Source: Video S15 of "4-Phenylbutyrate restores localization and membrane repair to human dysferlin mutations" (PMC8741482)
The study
Dysferlin is a plasma membrane protein involved in muscle membrane repair. The authors test whether 4-phenylbutyric acid (4-PBA) changes the membrane localisation and repair function of dysferlin carrying patient missense mutations, in cultured cells and in mice.

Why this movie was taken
It is one of four conditions (wild type or mutant, water or 4-PBA). It shows a myofibre isolated from the extensor digitorum longus muscle of a male MMex38 mouse, homozygous for dysferlin L1360P (equivalent to human L1341P), given 4-PBA (2 mg/mL) in drinking water for 48 h. The bath contains calcium and FM1-43 (green), a dye that normally cannot cross the membrane; green inside the fibre reports dye entry. A 405 nm laser wounds the membrane for 5-10 s; the white arrow should mark the wound site. Single-panel confocal imaging starts before wounding, about 1.1 s per frame, for about 3 min. Scale not given.

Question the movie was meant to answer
After laser wounding, does dye enter this fibre, where, how much, and how does this change over time?

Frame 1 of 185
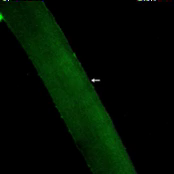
This is a single adult muscle fibre, one long multinucleate cell whose sarcolemma separates calcium-poor cytoplasm from a calcium-rich bath. When that membrane tears, calcium rushes in. In healthy muscle this is known to recruit dysferlin, a calcium-sensing C2-domain protein, along with annexins, MG53 and vesicles that help seal the hole within seconds to a minute or so. The L1360P substitution is thought to make dysferlin misfold and be degraded, leaving too little at the membrane. 4-PBA, a chemical chaperone, may let more of it reach the surface. The laser will test whether that dysferlin works: FM1-43 barely fluoresces in water but brightens in lipid, so a leaking fibre should light up on its internal membranes, spreading from the wound until the hole closes.

For now the fibre looks intact. Its edge is smooth and continuous, and no dye has collected beside the arrow, so the wound has apparently not yet been made. The weak, uneven signal within is the baseline for judging later entry; it probably combines autofluorescence with dye in surface membrane and T-tubules, which open to the bath. The bright spot on the opposite edge, far from the arrow, predates wounding and may be attached debris or a damaged neighbouring cell.

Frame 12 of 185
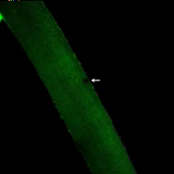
The laser has now hit the fibre, but dye has not visibly begun to enter. About 5-6 s into the movie a dark spot appears abruptly just beneath the sarcolemma beside the arrow, where about two thirds of the signal is lost. The spot is fully formed in the first frame that shows it and never deepens, so the laser burst probably fell in an unrecorded pause and is already over. The 405 nm light has probably bleached or destroyed the fluorescent material there.

Over the next 6-7 s the spot keeps its size and regains less than a tenth of the lost signal. So slow a return fits molecules held mainly on membranes, mitochondria or myofibrils, with only slow replacement, rather than freely diffusing ones.

The dark spot alone does not prove that the membrane is open. A breach should let FM1-43 reach internal membranes and brighten around the spot, yet its rim shows no gain. Either the tear is still small, dye binding lags behind calcium entry, or the membrane is not torn. The fibre shows no obvious local contraction, so any calcium entry has not produced a visible contracture. It is too early to judge repair.

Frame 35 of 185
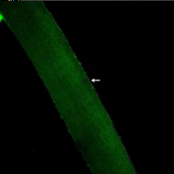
About 30 s after the laser hit, the fibre is slowly refilling the damaged spot, and it does so from the sarcolemma inward. The spot has climbed back to roughly three quarters of its pre-wound brightness. The strip against the sarcolemma is almost fully restored, while the inner side, deeper in the cytoplasm, has recovered least, so the darkest point has moved inward.

Return from the surface side suggests that the fluorescent material comes largely from the bath or the surface membrane, rather than by diffusion from cytoplasm on all sides. FM1-43 could be entering through a small breach, spreading along the sarcolemma, or re-entering T-tubules from the bath. These cannot be separated while the signal is still below its starting level, because recovery from bleaching and dye entry both raise it.

No focus brighter than the surroundings has formed at the arrow, and the more distant fibre has not brightened. In other work, FM1-43 spreads rapidly inside laser-wounded human myotubes carrying another dysferlin missense mutation (PMC3502493). Such rapid filling is absent here, which fits early sealing, perhaps by rescued dysferlin, but also a very small wound. The fibre's outline remains unchanged, with no visible contracture.

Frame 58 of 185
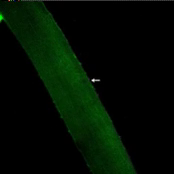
Nearly a minute after the laser hit, the fibre is still refilling the damaged spot, at about half the earlier pace. The spot has reached roughly nine tenths of its pre-wound brightness, while the rest of the fibre is slightly dimmer than at the start. The remaining dim patch is smaller and now sits a little below the surface.

The sarcolemma at the arrow has meanwhile become slightly brighter than before the wound, and more so than the neighbouring membrane. The gain is faint, but it may be the first FM1-43 gathering at the injury: dye held by damaged or newly added membrane, or a small leak whose dye is caught by the first membranes it meets. The dim patch does not argue against such a leak, because slow dye entry on top of bleaching would look like this partial refilling.

No dye plume spreads from the arrow and the outline shows no contracture, so a large open tear is unlikely. Early sealing, possibly helped by rescued dysferlin, and a small wound both remain possible.

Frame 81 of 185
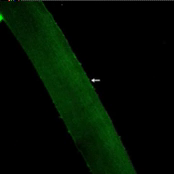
About 80 s after the laser hit, the fibre has begun to gain FM1-43 at the wound beyond what it lost. The dim patch has almost merged with the neighbouring cytoplasm, but this part of the fibre edge was darker than its surroundings before the hit. Measured against its own starting level, the spot passed full recovery at about 70 s and is now roughly a tenth brighter, while the fibre as a whole is about 5% dimmer than at the start.

Simple recovery from bleaching should level off at or below the starting signal, so overshooting it means new dye is binding here. The gain is greatest against the sarcolemma and fades within a short distance inward. FM1-43 may be entering slowly through an incompletely sealed tear, or labelling membrane that was damaged or added during repair and holds more dye than before.

The rate is slow and no bright plume has formed, so a wide-open breach is unlikely. The outline shows no contracture. A partial or early seal and a minimal wound both remain possible.

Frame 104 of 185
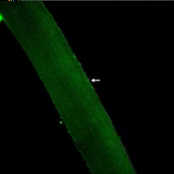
About 108 s after the laser hit, the fibre is still accumulating FM1-43 at the wound, slowly and close to the surface. No dim patch remains beneath the arrow. The spot is now more than a quarter brighter than before the hit, while the fibre as a whole has only returned to about its starting level. The gain is strongest at the sarcolemma and weakens with depth.

This steady rise fits a small leak whose dye is trapped by nearby membranes, or continuing labelling of membrane exposed or added at the injury. It does not look like a wide breach, which should have sent dye much further into the fibre by now. No contracture is visible. Sarcolemma on the opposite side has also brightened a little, so some of the gain is probably general surface labelling or a slight focus change, but the wound gains far more.

On that opposite side, within the last 10 s or so, a small bright body appeared just outside the sarcolemma, near a slight projection already there, then shifted a little along the edge. It is probably lipid-rich debris drifting into focus and catching on the surface; a membrane bleb or vesicle from that projection is also possible. The adjacent cytoplasm does not brighten, so it is not evidence of dye entry, and its distance from the arrow gives little reason to link it to the wound.

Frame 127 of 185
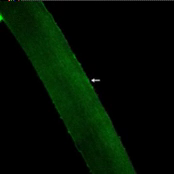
About 130 s after the laser hit, the fibre's wound has become a visible bright focus. FM1-43 at the arrow is now about one and a half times its pre-wound level and slightly brighter than any other point along this edge, while the fibre as a whole is only back at its starting brightness. This continues a rise already under way for about a minute.

The dye also reaches weakly inward. A faint gradient extends from the sarcolemma to about a third of the fibre's width and a short way along the edge to either side. Slow entry with trapping on T-tubule and reticulum membranes would give such a gradient; so could dye spreading from heavily labelled repair membrane into nearby T-tubules. A focus shift does not explain it well, because the gain is centred on the wound and far exceeds that elsewhere.

The deeper cytoplasm stays at baseline and no contracture appears, so a large open breach remains unlikely.

The bright body on the opposite side has gone within about 10 s, leaving the edge intact, which favours loose debris over a bleb.

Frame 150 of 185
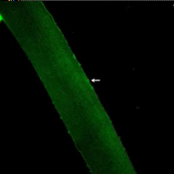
About 155 s after the laser hit, the fibre is still adding FM1-43 at the wound, though more slowly. The spot is now about 60% above its pre-wound level and stands out more clearly from the other bright points along the same edge. In these 25 s its rise over that of distant membrane was roughly half as fast as in the 25 s before.

The gain remains steepest at the sarcolemma and falls off inward over about a third of the fibre's width, with little further advance. Slowing entry through a nearly closed tear would produce this, and so would labelled repair membrane approaching equilibrium with the bath. The surface membrane elsewhere is also brightening gently, so part of the rise is probably general dye binding or focus drift.

The fibre keeps its outline without contracture. Rescued dysferlin could explain why entry is so limited, but dysferlin is not imaged.

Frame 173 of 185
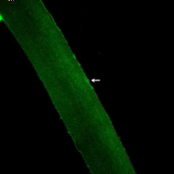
About 180 s after the laser hit, close to the end of the recording, the fibre's wound is still slowly gaining FM1-43. The spot is about three quarters brighter than before the hit and is the brightest point on this edge. Its rise has not levelled off: it continues at about the same slow rate as in the previous interval.

The surrounding gradient has strengthened too. Dye is most concentrated against the sarcolemma, weaker in the cytoplasm just beneath, and barely detectable by mid-fibre, so it is spreading inward a little but is mostly held near the injury. This fits a very slow leak captured by local membranes, or repair membrane still taking up dye from the bath.

The fibre shows no contracture, so a large unsealed tear remains unlikely. Limited entry is what rescued L1360P dysferlin would be expected to give, but attributing it to 4-PBA requires comparably wounded, water-treated mutant fibres.

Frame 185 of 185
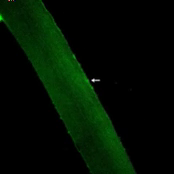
The recording ends, about 195 s after the laser hit, with FM1-43 still concentrated in a small focus under the sarcolemma at the arrow. The focus is about 80% brighter than before the hit and clearly brighter than anything else on this edge. Over the last 13 s it keeps its place and rises only slightly, without a clear plateau.

Dye accumulation is therefore slow, modest and local: bleaching, refilling from the surface, full recovery at about 70 s, then a steady gain that slowed after about 130 s. A faint gradient reaches about a third of the way across the fibre, while the middle changes little. The fibre never shows a contracture. A breach left wide open for three minutes should have stained far more internal membrane, so the sarcolemma probably sealed largely or was only narrowly opened. A small residual leak and continued labelling of repair membrane both remain possible, and the lack of a plateau means that complete closure is not shown.

This is the outcome expected if 4-PBA returned working L1360P dysferlin to the membrane, but dysferlin is not imaged here, and the link rests on comparison with water-treated mutant fibres.

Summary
A muscle fibre's sarcolemma keeps calcium-rich bath out of its cytoplasm. In other work, calcium entering through a tear recruits dysferlin, annexins, MG53 and vesicles to seal it; FM1-43 reports failure by brightening on internal membranes. The equivalent human L1341P dysferlin aggregates in the endoplasmic reticulum and is missing from the sarcolemma (PMC3502493); 4-PBA may help it reach the surface.

Here the laser hit about 5-6 s into the movie, leaving a dark spot beneath the sarcolemma, probably bleached or destroyed fluorescent material. The spot refilled from the sarcolemma inward, passed its pre-wound level about 70 s after the hit and kept brightening: about 30% above it by 108 s, 50% by 130 s and 80% at the end, about 195 s. The fibre far from the wound ended only about 6% above its start. The gain was greatest at the sarcolemma and faded over about a third of the fibre's width. It slowed after about 130 s without reaching a plateau. No contracture appeared. The fibre therefore probably sealed largely or was only narrowly opened; dysferlin itself was not imaged.

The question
Yes, dye accumulates at the wound, but slowly, modestly and locally. Frame 12 shows the dark spot, frame 35 its partial refilling, frame 81 the first clear rise above the pre-wound level, and frames 127 to 185 a growing focus that becomes the brightest point on that edge. Mid-fibre cytoplasm changes little. The companion movies put this in context. In the water-treated mutant fibre, dye passes the pre-wound level within about 11 s and forms an intense, saturated plume within a minute. The two wild-type fibres instead rise slowly to about 1.6 and 1.8 times their starting levels, without a clear final plateau, much like this fibre's 1.8. This supports restored repair with 4-PBA, but each condition is one fibre, and wound size and display settings may differ. Whether the focus is dye that leaked in or labelled repair membrane remains uncertain.

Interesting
First, the bleached spot refills from the membrane side, and its darkest point moves inward. This suggests supply from the bath or surface membrane: slow dye entry, spread along the sarcolemma, or exchange in T-tubules. I am fairly sure of the direction, less of the cause. Bleaching below wounding power, with and without FM1-43, would separate these.

Second, the wound keeps gaining dye beyond full recovery and never clearly levels off. This could be a small residual leak caught by the first membranes, or membrane added at a repair site that holds more dye. I am confident of the gain, not of its cause; surface membrane elsewhere also brightens slightly, so general labelling or focus drift contributes a little. Tagged dysferlin or annexin, an impermeant dye added after one minute, and longer recording would help.

Third, the fibre shows no visible contracture despite bath calcium. Calcium entry may have been brief and local, or the tear tiny; confidence is low. Calcium imaging during wounding, with calcium-free controls, would show whether the sarcolemma opened and when it closed.

